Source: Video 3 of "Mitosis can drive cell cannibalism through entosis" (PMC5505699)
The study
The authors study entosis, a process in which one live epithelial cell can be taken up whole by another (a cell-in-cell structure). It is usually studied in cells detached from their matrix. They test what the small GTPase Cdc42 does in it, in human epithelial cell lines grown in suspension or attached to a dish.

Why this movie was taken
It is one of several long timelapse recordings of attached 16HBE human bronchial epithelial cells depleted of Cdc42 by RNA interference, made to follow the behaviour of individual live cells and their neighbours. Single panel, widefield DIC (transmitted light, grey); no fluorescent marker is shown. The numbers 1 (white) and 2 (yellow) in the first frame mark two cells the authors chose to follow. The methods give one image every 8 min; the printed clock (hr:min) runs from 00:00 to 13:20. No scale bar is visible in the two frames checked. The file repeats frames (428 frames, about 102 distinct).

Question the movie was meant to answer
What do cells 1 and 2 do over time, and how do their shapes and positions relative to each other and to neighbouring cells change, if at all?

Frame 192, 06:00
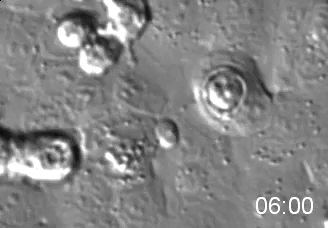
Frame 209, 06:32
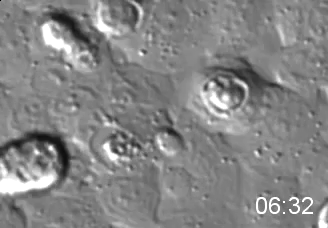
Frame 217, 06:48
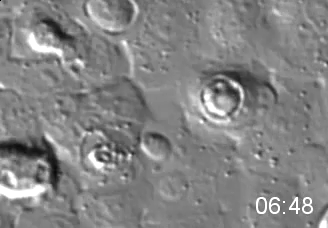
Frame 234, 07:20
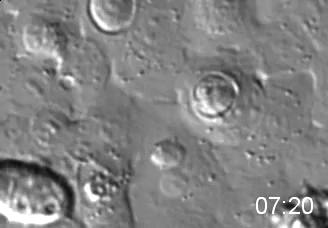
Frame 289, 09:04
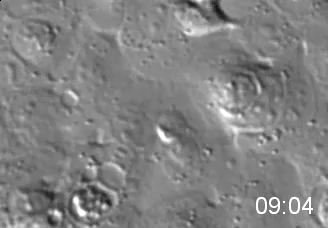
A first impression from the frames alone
The enclosed compartment grows from about one-daughter size to about the size of cell 1 at metaphase. Seen: the ring at 06:00-08:16 is clearly narrower than cell 1 was as a mitotic sphere. After its outline weakens around 09:04 it returns about a quarter wider, roughly matching that sphere. Geometry: for spheres, a doubling of volume widens the diameter by about 26%. Inference: a single daughter may occupy the first ring, with the second joining the same space, or the inner cell may grow, swell or flatten. This is a concrete, testable hint about how many daughters were taken up. The widths are rough and DIC gives no height.

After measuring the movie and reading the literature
Ring "growth" joins two different nested outlines
In this one cell, the ring around the swallowed body seems to grow, but in two images the small and the large ring are both visible, one inside the other, so two outlines were read as one; the authors already describe the movie as one daughter cell inside its sister, both inside a neighbour.

No membrane label, DNA label or volume exists for this movie, so what each ring is cannot be tested; what follows concerns one structure.

The first reader saw a ring inside cell 2 that was narrow at 06:00-08:16, blurred near 09:04, and came back as wide as cell 1 in mitosis. The sizes hold. The early ring is about 37 px by its dark edge and the later one about 53.5 px. Cell 1 as a mitotic sphere is 53-57 px, or 58-61 px at a lower threshold, and the daughters 37-49 px. The step is about 1.4-fold.

Growth of one rim is not what the images show. In 2 of 101 distinct images (frames 306, 311) both rings are present, one inside the other. The inner edge, at 18-19 px, is where the single ring was just before; the second edge is at 29-31 px. Afterwards the larger outline dominates, and two rings are clear again late. The reader's comparison therefore joined two outlines. Whether the larger outline was new is undecided: an early outer trace also scores above empty sites.

The most likely reading is the authors' own: their caption says the daughters engulf each other and are then engulfed by cell 2, and Fig. 2c draws both rims. The ring sizes, and the merging of both daughters into one lump on cell 2 at 03:28-04:08, fit this. So the guess that both daughters are inside is probably right, but late joining or swelling of one growing space is not supported.

Several results count against certainty. In Video 6, captioned as a single engulfed daughter, an outer ring also becomes distinct around an inner body, so two rings need not be two daughters. Video 7 shows a vacuole enlarging around an inner cell. The inner sphere would hold only about a third of the outer volume, and a fifth late, not half. The inner ring cannot be traced for about an hour. I therefore put nested daughters at 65% and a vacuole around one daughter at 22%. None of the 5 other movies opened reproduces the whole change; Videos 2 and 8 show two bodies side by side and Video 1 a single rim without steady growth.

The cause of the change of outline (focus, cell height, rounding or fluid) is untested. The biology is already in the source paper; what remains is a caution about reading sizes from nested outlines in DIC.

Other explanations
(1) One daughter in an enlarging or newly visible entotic vacuole, about 22%. For: concentric rings around a single daughter in Video 6 and vacuole enlargement in Video 7, so 2 of 5 movies show that this can happen; the late inner ring is small. Against: both daughters appear to enter here, the space between the rings looks granular by eye, and the authors label both rings as daughters.
(2) Inner ring = nucleus, outer ring = cell, about 8%. For: small late inner ring with bright spots. Against: strong refractile early rim. Not testable without DNA stain.
(3) Second daughter joins the first ring near 09:30, about 2%: no body is seen arriving.
(4) Continuous growth or swelling of one rim, about 3%: two rims coexist in frames 306 and 311.
(5) Focus alone may decide which rim is seen, but is unlikely to create two complete rings; focus was judged by eye, not measured.

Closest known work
Nearest: PMC5505699 (source, opened): same movie and same nested-daughter reading; what it lacks, in the parts read, is a size trace and the change of outline, which is a measurement note and not new biology. PMC11059358 (opened at passages): reviews mitotic entosis and cites the source; passages returned do not mention nested daughters. PMC10418304 (opened at passages): entosis fate in breast cancer tissue; no growth trace in passages returned. Abstract openings only: PMC7822940 (vacuole pH) and PMC9816111 (cell-in-cell in Pals1 mutants).

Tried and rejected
Circle fits with fixed radius windows hit the window limits in many frames; their outer values before frame 306 are not used. Threshold filling of the mitotic cell failed and was replaced by radial edges, which vary with threshold. The coverage score does not separate the early inner ring from the best empty site. Outer outline already present at 06:00: a lower-left dark line at r = 25-29 px in frames 192-221 and above-control coverage suggest it, but there is no consistent opposite arc; undecided. Video 1 diameters are noisy. Video 6 rings were not measured.

